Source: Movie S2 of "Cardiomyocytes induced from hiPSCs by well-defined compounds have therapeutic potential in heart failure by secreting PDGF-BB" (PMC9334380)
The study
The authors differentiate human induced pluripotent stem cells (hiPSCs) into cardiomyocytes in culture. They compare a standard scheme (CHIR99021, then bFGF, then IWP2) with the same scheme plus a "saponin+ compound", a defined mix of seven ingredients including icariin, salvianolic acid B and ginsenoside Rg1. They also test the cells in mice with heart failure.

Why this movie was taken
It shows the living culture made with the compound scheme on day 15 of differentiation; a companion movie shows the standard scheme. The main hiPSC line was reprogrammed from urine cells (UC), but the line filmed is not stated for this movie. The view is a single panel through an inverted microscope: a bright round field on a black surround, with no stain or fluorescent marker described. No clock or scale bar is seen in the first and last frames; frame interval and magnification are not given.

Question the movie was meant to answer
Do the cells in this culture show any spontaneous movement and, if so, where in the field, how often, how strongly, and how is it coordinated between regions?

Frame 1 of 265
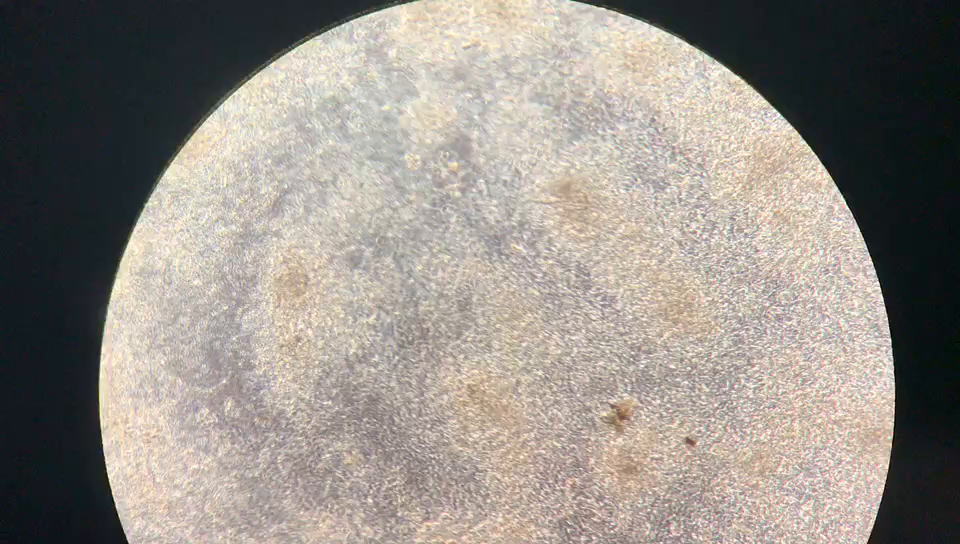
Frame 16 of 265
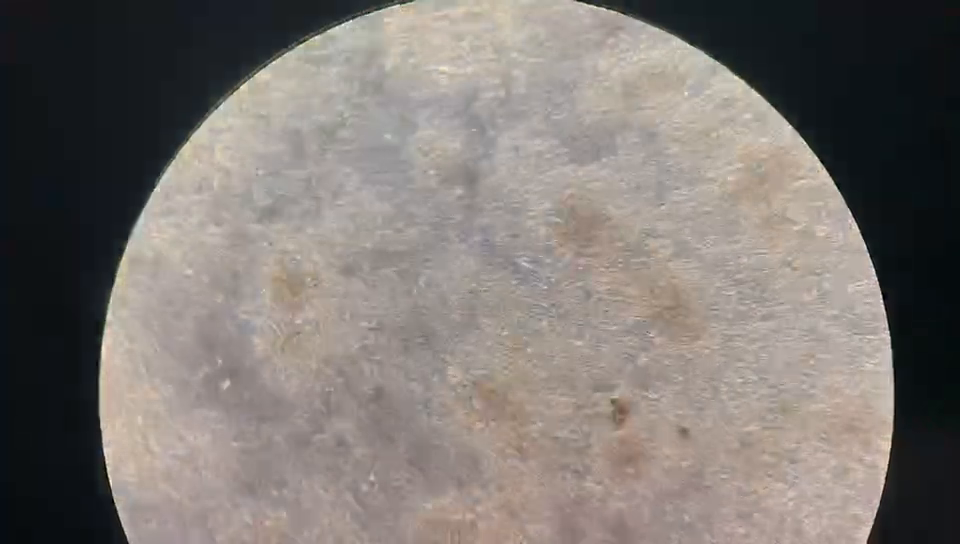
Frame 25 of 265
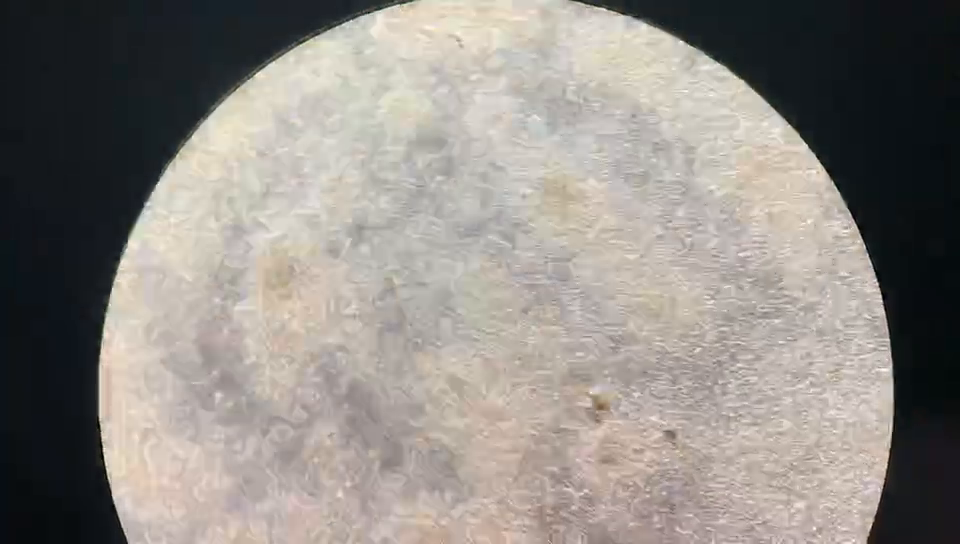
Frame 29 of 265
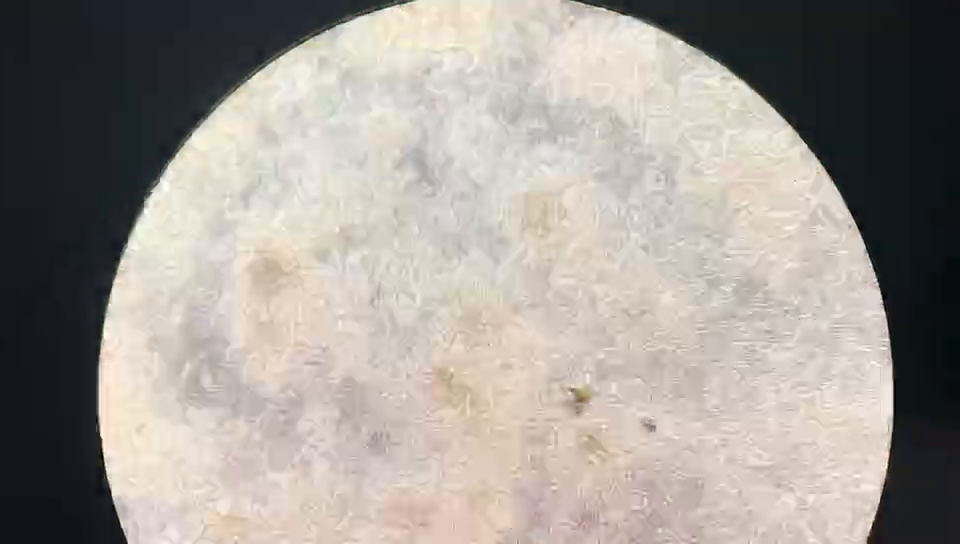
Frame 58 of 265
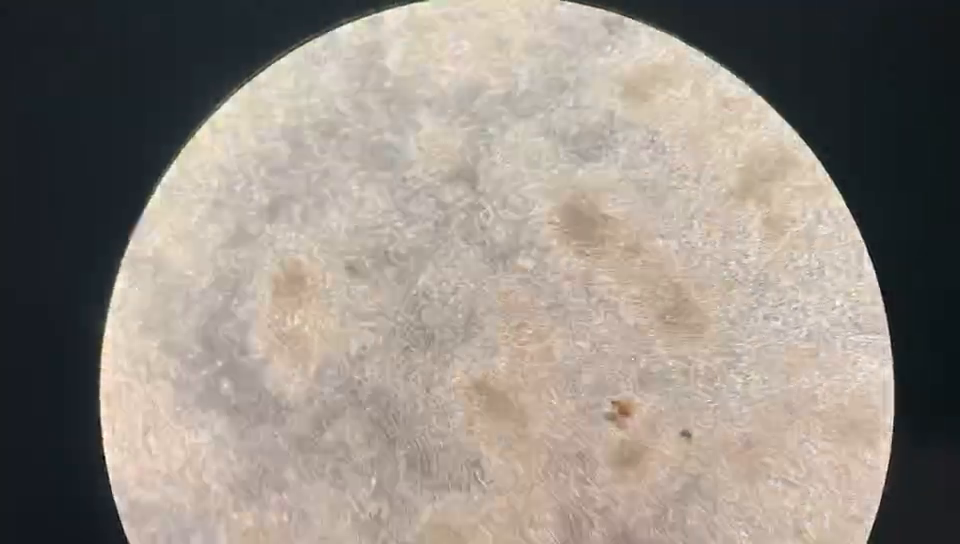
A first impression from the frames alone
Shortening crosses the field in a fixed order, with a lag of about a quarter cycle. Seen: in each return, tissue between the left-hand and lower mounds shortens by about a tenth while the gap between the upper-right mound and clump is still stretched. That gap then shortens by nearly a fifth, about five frames later. The order holds from the first cycles (frames 43-53) to the last (251-262). Mound darkening follows the same order: at frame 214 the left-hand mound is dark while the upper-right one is at its palest, and by frames 222 and 242 the upper-right one is dark. Known: hiPSC-cardiomyocyte sheets usually conduct fast enough for a small microscope field to look almost synchronous. Inference: a lag this large could mean very slow conduction, a circulating wave, or late shortening caused by stretch and recoil. The missing scale bar and frame interval prevent a speed estimate.

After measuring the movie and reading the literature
Each heartbeat sweeps the dish left to right
In this one filmed dish of human stem-cell-derived heart muscle, all 12 measured beats cross the view in the same order, from the left to the upper right, about a quarter of a beat later on the far side; such contraction waves are already known, and the movie cannot show what sets the delay.

The cause of the lag cannot be tested in this movie: there is no voltage or calcium signal and no scale. What can be tested is the order, and that is clear.

I followed the tissue by optical flow through all 265 frames and computed how much each patch shrinks. The period is 20.83 frames, near 30 frames per second if the paper's 90 beats per minute is right. In 12 of 12 cycles of this one culture shortening crosses from the left to the upper right. The left is smallest at phase 9 and the upper right at 14.5, a quarter cycle. Two landmark distances give a lag of 4.7 frames. Four mounds, followed by brightness, darken in the same order, although an automatic choice of dark points was too noisy to show it.

A synthetic rigid shift gives no interior strain and synthetic synchronous beating gives no gradient. The rigid control does make false strain near the rim, which mimics a rotation; inside the reliable area 0 of 5 loops show a rotor.

The likeliest cause is an ordinary excitation wave entering from outside the view, which is an inference. Tissue in the middle of the sequence shortens as strongly as the ends, where a mixture of two blocks would dip to 0.62. Passive stretch probably contributes: a component in phase with the swing of the sheet changes sign from left to right. A circulating wave with an unseen core is not excluded.

Slow conduction is undecided. The comparison movie S1 also shows an ordered wave, in the opposite direction, in 4 of 4 cycles, with a period three times longer. Its speed depends on the area fitted, 24-82 pixels per frame against 49-61 here, and equal magnification is not shown. So the movies do not show that conduction differs, nor that it is the same. With a guessed field width the speed here is 0.4-1.3 cm/s, below one published day-18 value of 3.5 cm/s.

The paper's caption already says the cells 'beat in sheets and waves', and its electrode maps show sequential activation in other preparations of both groups. The nearest paper opened, PMC7511828, maps contraction waves in such sheets and shows that mechanical and electrical order can differ. What remains is a number for one movie. The observation is sound; the phenomenon is known.

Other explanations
1. Synchronous or two-block activation with passive stretch and recoil making the lag: about 0.15. For: the sign-changing component in phase with the swing; the right side is stretched as the left shortens. Against: no mid-phase dip in amplitude; four mounds darken in order. Needed test: calcium or voltage; not possible here.
2. Wave circulating around a core outside the view: about 0.12. For: steady rate, one direction in 12 of 12 cycles, shortened for 0.53 of the cycle. Against: no winding on 5 of 5 loops; S1 is shortened for 0.50 of its cycle while beating slowly, so this is not specific. A pacemaker outside the view fits equally well. Needed test: a wider field.
3. Unusually slow conduction in this culture (a form of the main explanation, overlapping it): about 0.25. For: the guessed-scale speed is below a published value. Against: nothing firm; S1's range, 24-82 px/frame, includes S2's 49-61, so no difference is shown. Needed test: scale bar.
4. Camera, stage, edge or optical-flow artefact: below 0.03, on the rigid and synchronous controls.

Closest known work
Nearest opened: PMC7511828 (passages): motion vectors plus electrode array in hiPSC-cardiomyocyte sheets. Same: label-free contraction waves over a sheet with one-way excitation. Differs: spontaneous contraction there began at several sites; ordered waves came with pacing. Left as new here: only the numerical order and lag in this movie.
PMC9830584 (passages): dye-free mechanical waves with voltage and calcium in hiPSC-cardiomyocyte layers; differs in being paced and calibrated.
PMC9299844 (passages): regionally varied contraction on rigid plastic despite identical action potentials; supports a mechanical contribution.
PMC5339708 (passages): embryonic stem-cell cardiomyocytes, about 35 mm/s at day 18, up to 120 mm/s at day 28; electrical.
PMC7031392 (passages): spontaneous circulating waves in hiPSC-cardiomyocyte rings; ring geometry.
PMC10487143 (passages): review of optical mapping; no speed found in passages read.
PMC5509676 (abstract only): induced rotors in atrial-like sheets.
PMC10119986: not available; a lead only.

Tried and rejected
- Single-step flow to one reference jumped in places; replaced with warm-started flow.
- Apparent full rotation of phase: caused by the edge zone, where rigid motion makes false strain.
- Dense intensity phase map and automatic dark points: noisy and not in order; four mounds tracked by hand were in order. The four were chosen by eye.
- S1 relaxation fit: unreliable.
- Claim that S1 and S2 waves have similar speed: withdrawn, since S1's speed ranges over 24-82 px/frame with the fitted area and magnification is unproven.

